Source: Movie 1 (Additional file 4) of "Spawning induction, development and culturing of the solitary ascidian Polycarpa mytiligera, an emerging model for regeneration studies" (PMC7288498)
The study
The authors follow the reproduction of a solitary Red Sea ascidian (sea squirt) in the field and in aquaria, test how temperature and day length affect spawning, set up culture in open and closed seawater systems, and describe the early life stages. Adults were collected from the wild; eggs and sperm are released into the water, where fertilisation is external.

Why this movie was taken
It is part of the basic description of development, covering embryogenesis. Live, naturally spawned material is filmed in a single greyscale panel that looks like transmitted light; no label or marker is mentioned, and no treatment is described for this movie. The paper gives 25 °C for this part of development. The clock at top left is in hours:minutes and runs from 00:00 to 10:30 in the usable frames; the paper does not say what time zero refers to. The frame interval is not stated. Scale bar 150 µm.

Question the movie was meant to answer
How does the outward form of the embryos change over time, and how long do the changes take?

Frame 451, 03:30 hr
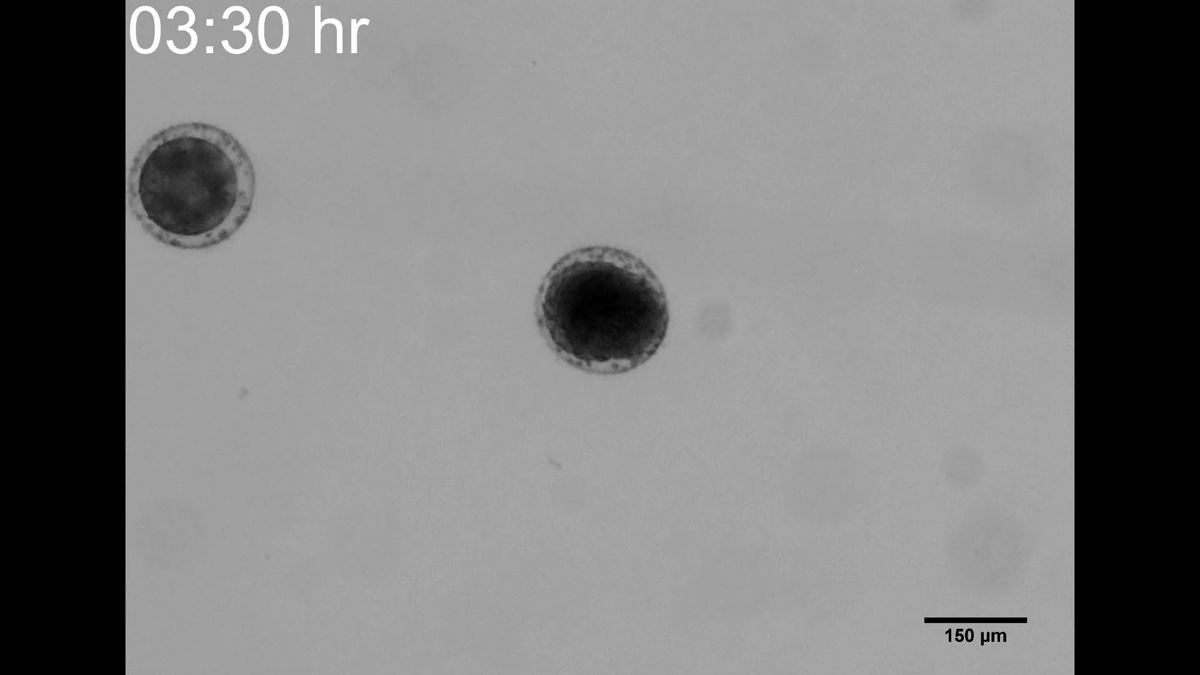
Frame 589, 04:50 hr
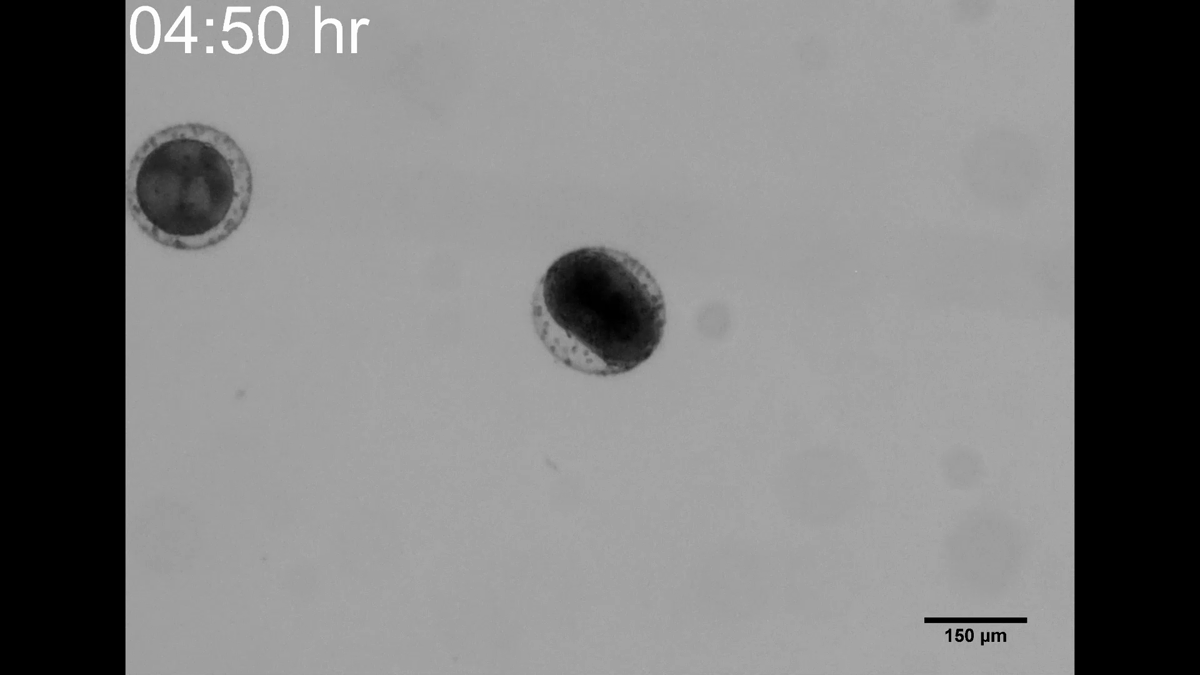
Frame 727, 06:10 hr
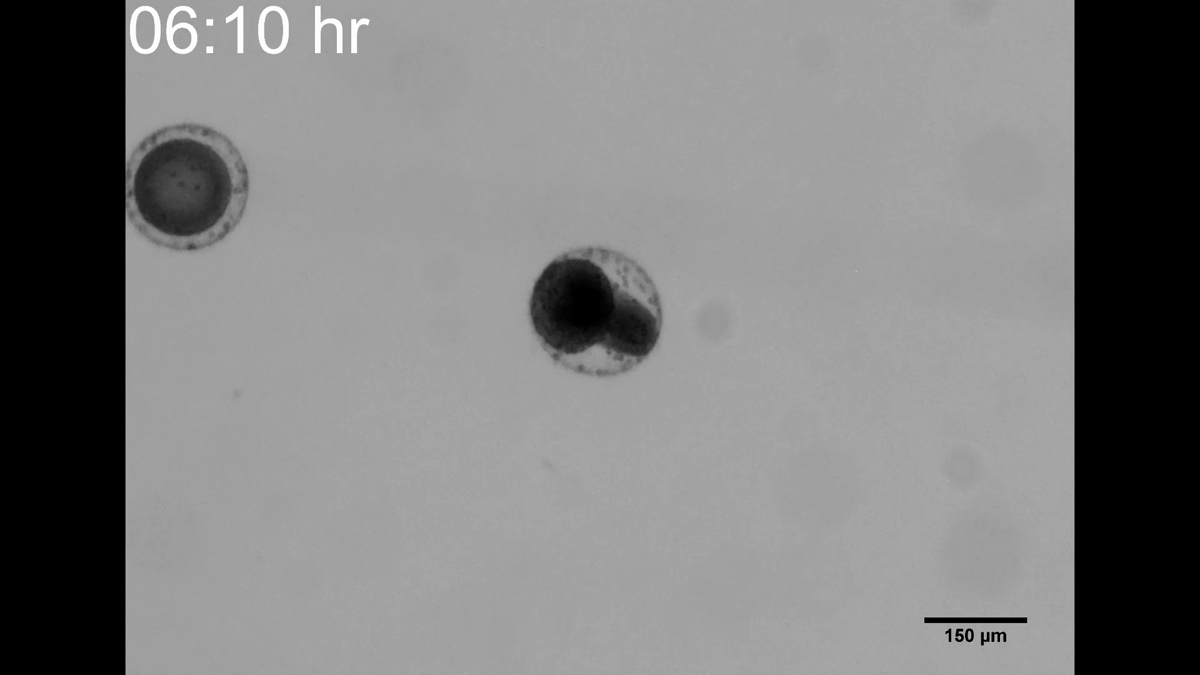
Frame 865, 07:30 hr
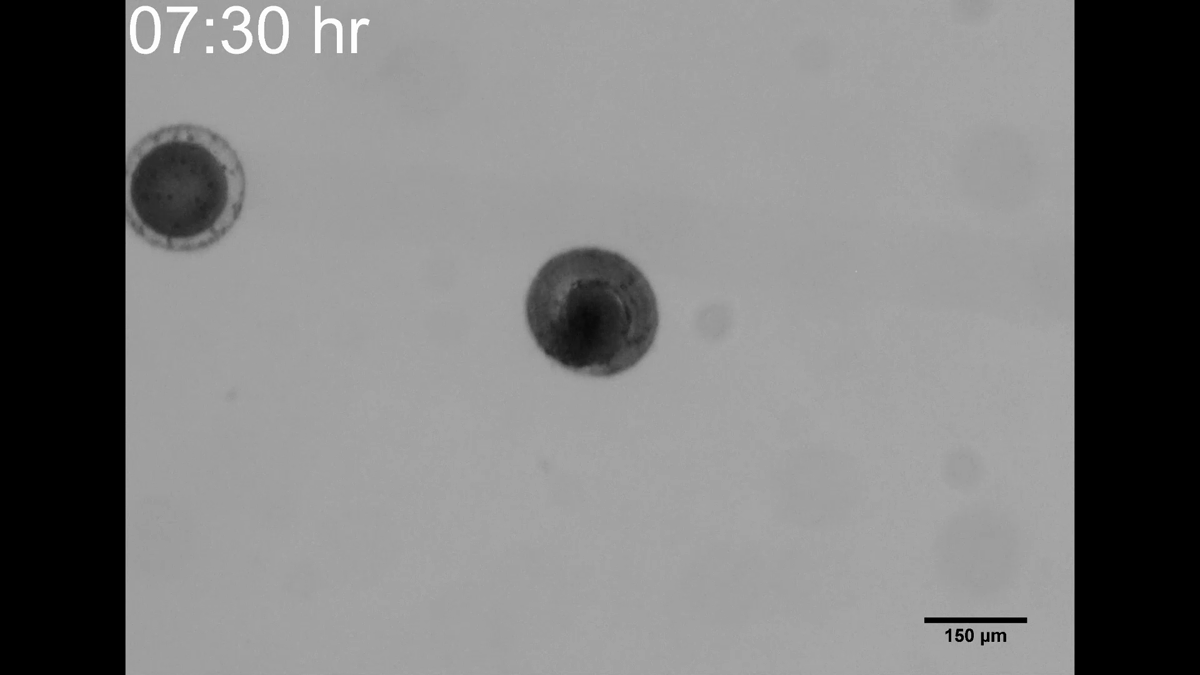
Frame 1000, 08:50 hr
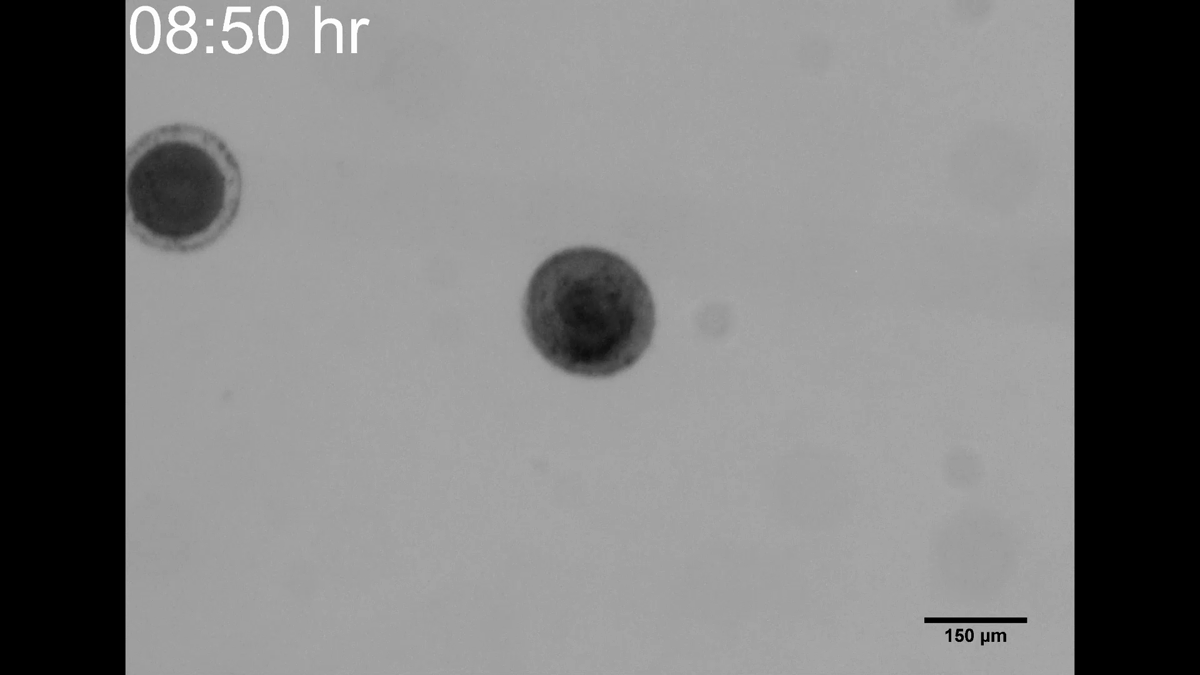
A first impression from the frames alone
An egg that never cleaves reorganises its cytoplasm: several pale patches appear, become one central pale zone, then fade. Seen: the cytoplasm is almost uniform early on. Several separate rounded pale patches appear at about 02:20-02:40 and change arrangement through 03:10-05:00. By 05:20 one large central pale zone with a dark rim replaces them, and it has faded by about 08:40. No furrow appears. Established: unfertilised ascidian eggs are generally arrested in meiotic metaphase I, and asters or nuclei exclude yolk and look pale in transmitted light. Inference: several discrete pale centres that merge do not suit a quiescent egg well. They could be multiple sperm asters or pronuclei (polyspermy), late activation with nuclear cycles but no cytokinesis, or yolk and organelle sorting as the cytoskeleton fails in an ageing egg. The change lasts hours and passes through ordered stages, and the background does not explain it.

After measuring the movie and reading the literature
Uncleaved sea-squirt egg sorts, then remixes, its contents
In one of two sea-squirt eggs that never divided, and the only one in view throughout, pale patches appeared, became fewer until one pale central area remained, and then faded over about three hours; the cause cannot be told from this movie.

What cannot be tested comes first. The movie has no DNA or tubulin label, no focus series and no record of which eggs were fertilised, so the cause is open. The full sequence was seen in one egg, the only uncleaved egg that stayed in view. A second left after 2:40.

In that egg the observation holds. From 0:10 to 1:40 the cytoplasm is nearly even. Texture then more than doubles by 3:20-4:00. Several pale patches become about three large ones at 4:40, two at 5:00 and one lobed zone at 5:10, which rounds up and fades. Core density falls from 1.37 to 0.705 while the rim rises from 1.09 to 1.31; they are equal again at 8:20. The rise and fall in patch number holds in 11 of 12 analysis settings and is negligible in the coarsest; the peak number itself is setting-dependent.

Blurring the 5:40 image to the later sharpness shifts core density by about 0.01, against the 0.58 observed, so the fade is not loss of focus. Several measurements cut the other way. A background step at 1:50 raises texture in both eggs at once. The left egg keeps climbing afterwards, but the second barely does, so its mottling is not a secure repeat. Mean density falls 6% during coarsening, so redistribution is not the whole account. The egg rocks, and single patches could not be tracked; true merging is inferred.

The first reader offered polyspermy, nuclear cycles without division, or yolk sorting in an ageing egg. The first two fit poorly: patches come hours after a sibling had four cells, and they become fewer. The rhythm test found nothing but was weak. A germinal vesicle, as in Fig. S2, would not follow several patches. Sorting in an ageing egg fits best, perhaps with late exit from meiotic arrest; passive sorting by density remains a strong rival.

The source paper does not mention uncleaved eggs in the passages read, and the figures opened (Figs. 1, 5, 6, S2, S4) and the table do not show this experiment. The nearest opened paper describes unfertilised Xenopus eggs becoming 'marble-like' on leaving metaphase. Aged starfish eggs bleb and fragment, which was not noticed here. What is left as new is the ordered sequence in one ascidian egg. Ten searches of open titles and abstracts found no ascidian account; older literature could hold one. Known unfertilised eggs, stained and filmed, would decide it.

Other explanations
1. Passive degeneration, yolk and clear cytoplasm sorting by density with no cell-cycle change: about 30%. A central pale disc could be a buoyant cap. Ordered coarsening and remixing do not exclude it; a focus series would be needed.
2. Polyspermy or several sperm asters: about 7%. Several pale centres fit; hours of delay and falling number do not. Untested without stains.
3. Nuclear cycles without cytokinesis: about 5%. Predicts rising number and rhythm. Number falls overall; detrended texture 2:30-4:50 has autocorrelation -0.27, -0.25, -0.01, 0.01, -0.03, -0.07. Weak test: 10-min sampling, short window, no positive control.
4. Rotation bringing fixed patches into view: about 6% as the whole cause. Between 3:10 and 5:00 allowing up to 25 degrees of in-plane rotation often improves the match, so single patches are not securely tracked; out-of-plane turning was not tested. Against: at 5:00-5:10 the pattern correlates at 0.94 with no rotation while two zones become one.
5. Germinal vesicle of an immature oocyte: under 2%. Fig. S2c resembles 5:40, but here the zone appears after several patches.
6. Focus, illumination or test cells: under 2% for the main sequence, but illumination is a serious rival for the onset at 1:50 and for the second egg.

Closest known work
NEAREST: PMC3268744 (passages opened). Unfertilised Xenopus eggs leave metaphase spontaneously 6-18 h after ovulation, lose the white spot, become 'marble-like', then die by apoptosis. Same: late, spontaneous pattern change in uncleaved eggs. Different: frog, metaphase II, surface pigment. Left as new: in one ascidian egg, internal pale patches becoming fewer, then one, then fading.
PMC12516129 (passages opened): frog egg extract without nuclei forms compartments; microtubule-depleted zones enlarge and merge. Same: several domains from a uniform start. Different: cell-free, tens of minutes, ends as a lattice.
PMC5785508 (passages opened): aged unfertilised starfish eggs bleb and fragment by caspase-dependent apoptosis. Same: ageing marine invertebrate egg. Different: no pale-patch sequence in the passages read; no blebbing noticed here.
PMC12071386 (keyword passages opened): nothing on mottling, yolk or ascidians in its main text.
PMC3156807 (abstract opening only): Xenopus egg apoptosis.
No ascidian report found.

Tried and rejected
Defocus as the cause of the fade: rejected by matched blurring. Illumination: rejected for the main sequence, not for the onset or the second egg. Constant total absorbance: only roughly true, see the 6% fall. Second egg as a repeat of the early stage: withdrawn after normalising texture by OD. Exact patch counts: setting-dependent, only the rise and fall is kept. Rhythm: none found, weak test. First-pass intensity SD was dominated by the bright egg edge. Single-patch tracking: not secure. First two crops partly missed the egg because of the letterbox.

